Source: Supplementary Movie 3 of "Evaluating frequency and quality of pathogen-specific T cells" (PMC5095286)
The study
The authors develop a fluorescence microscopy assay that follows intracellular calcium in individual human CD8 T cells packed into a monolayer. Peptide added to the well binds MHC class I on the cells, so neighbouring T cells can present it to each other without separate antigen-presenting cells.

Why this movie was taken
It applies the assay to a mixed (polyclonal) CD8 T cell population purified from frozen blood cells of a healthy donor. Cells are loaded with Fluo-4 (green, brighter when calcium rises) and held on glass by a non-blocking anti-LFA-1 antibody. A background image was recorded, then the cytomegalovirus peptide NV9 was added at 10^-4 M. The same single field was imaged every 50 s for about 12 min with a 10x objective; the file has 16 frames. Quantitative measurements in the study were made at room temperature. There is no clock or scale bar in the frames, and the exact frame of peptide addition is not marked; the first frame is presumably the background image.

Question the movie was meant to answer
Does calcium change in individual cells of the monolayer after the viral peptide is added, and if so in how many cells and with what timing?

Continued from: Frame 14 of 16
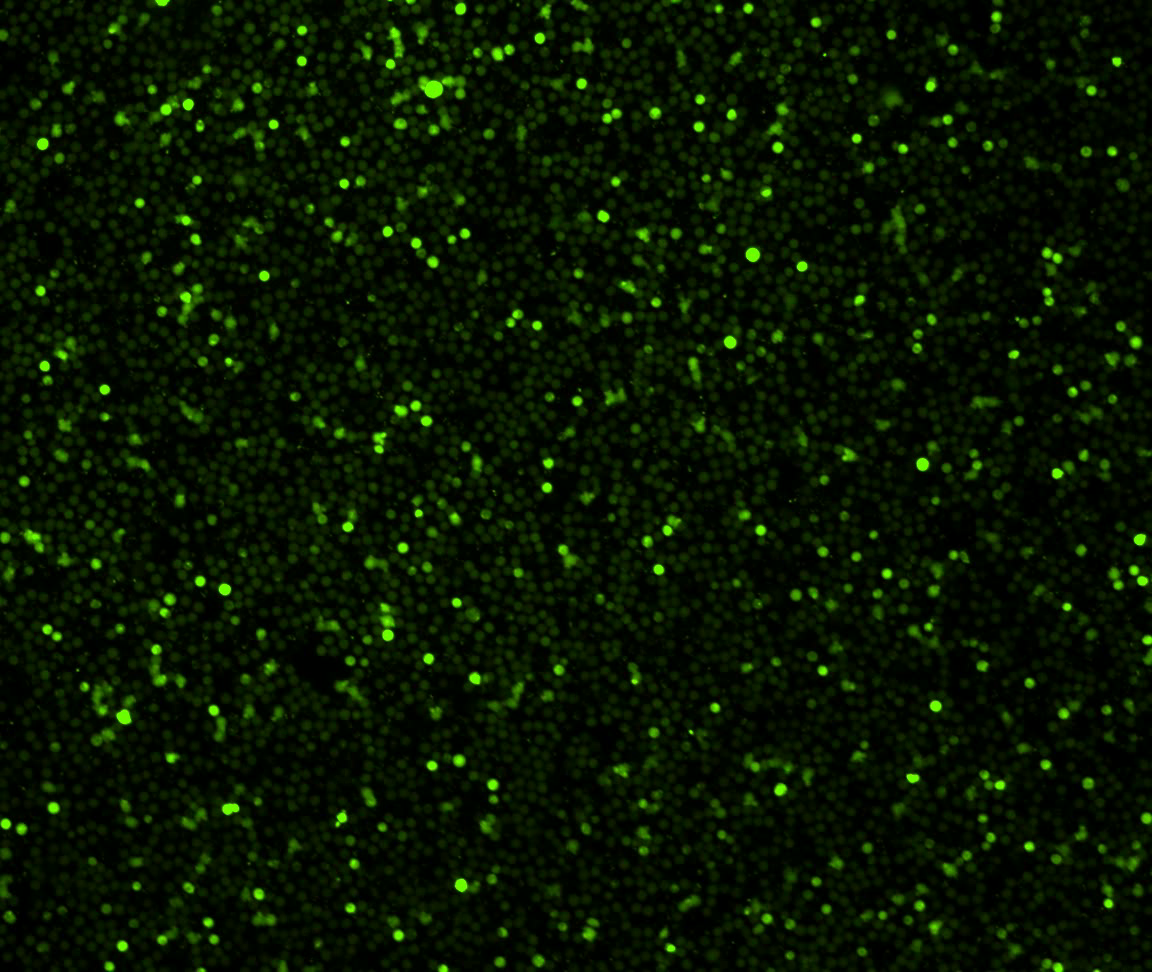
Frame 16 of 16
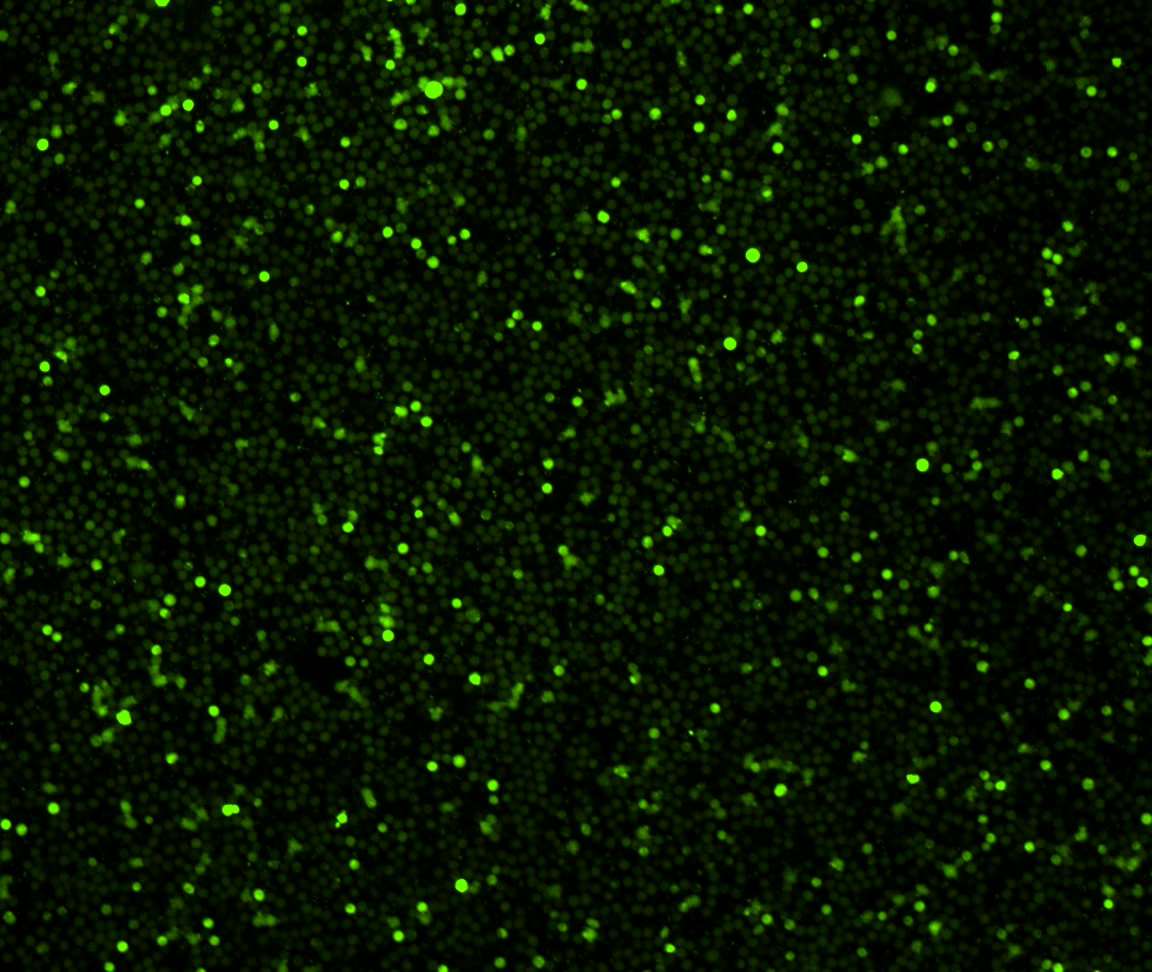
The CD8 T cells finish the recording on their calcium plateau, with responders still joining and leaving one at a time. In the first 50 s, a dim cell near a bright group switches on strongly and is only slightly dimmer 50 s later. Another cell brightens gradually over both steps, and a dim cell touching a weakly raised one turns on sharply in the second. Meanwhile, a late responder touching a bright cell falls by about half over the two steps but stays above its neighbours, while the bright cell holds. Such a stepwise fall fits calcium clearance after a brief rise better than detachment or dye leakage. The elongated patch seen earlier persists, though the cell at its end has dimmed.

Across the movie, then, calcium rises in a scattered minority, about 260 cells or roughly 6 to 8% of the layer. Nearly three quarters of them start in an early burst, followed by a long trickle, and about 90% of the early responders are still raised at the end, some 10 min later. This fits sustained receptor signalling with ORAI entry in NV9-specific clones. The frequency is plausible for this epitope: in healthy HLA-A2 carriers of the virus, such cells range from below 0.1% to above 26% of CD8 T cells (PMC12809745). The timing and selectivity support that reading, but proving it would need a control peptide or tetramer staining.

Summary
CD8 T cells in this monolayer can display NV9 to one another on MHC class I, and T cells with matching receptors should raise calcium through PLCγ1, IP3 store release and ORAI entry. At 0 s most cells are at low resting calcium, apart from a scattered bright minority. Almost none changes by 50 s. By 100 s about 140 dim cells have raised calcium, and by 150 s about 50 more have joined while most early ones climb further. About 30 join by 250 s; after that, recruitment slows to a few cells per 50 s. The first wave peaks near 150 s and eases to roughly three quarters of its peak by about 350 s, probably because pumps catch up with entry, and then holds. About 90% of the cells that rose by 150 s are still raised at 750 s, which fits a peak followed by sustained entry; a few later ones rise only briefly or oscillate. From 150 to about 450 s the responders also spread and elongate. Most cells stay quiet throughout, as expected if few carry a matching receptor.

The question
The movie answers this partly. Calcium does change in individual cells: about 260 cells, roughly 6 to 8% of the layer, rise after the presumed background image. The count shifts by some tens with the threshold, and cells already bright in frame 1 are excluded. Frames 1, 3 and 4 show this best. Nearly three quarters of onsets fall between 50 and 150 s, and the rest continue as a trickle to frame 16. The movie cannot establish NV9 specificity, because peptide addition is unmarked, the baseline is one image, and it includes no control peptide. In companion movies of the study, a T cell clone given a non-stimulatory peptide shows only about 1% of cells rising, singly and with no burst, while the same clone given its agonist lights up almost throughout. That supports a peptide-driven burst here, but those are different cells. The frequency is plausible: cells specific for this epitope range from below 0.1% to above 26% of CD8 T cells in healthy HLA-A2 carriers of the virus (PMC12809745).

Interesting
1. Responders change shape after calcium rises. Clearly elongated ones go from about 1 in 10 at 100 s to nearly half by 450 s, and their footprint grows by about a third, while cells bright from the start stay round, so focus is not the cause. Activated cells are probably spreading on the LFA-1 antibody or under neighbours, which may also lower their signal. I am confident of the shape change, less of its cause. Membrane and actin labels at higher magnification, with an actin inhibitor, would test it.

2. Touching groups of responders look striking, but across the layer responders are no more clustered than randomly chosen cells, and late ones start beside raised cells no more often than chance. This argues against signals spreading between neighbours. One possible exception is the largest bright cell, about twice the usual width, which has six responders close by where one or two are expected; it might be a strong presenter. Confidence in that is low, since it was picked after looking. Staining for monocyte and B cell markers would help.

3. Onsets span over 10 min, and responses persist, fade partly or, in a few late cells, come and go. This may reflect receptor affinity, peptide loading or spontaneous firing. I am confident of the spread but not its cause. A longer baseline, faster imaging, tetramer staining and peptide titration could separate these.

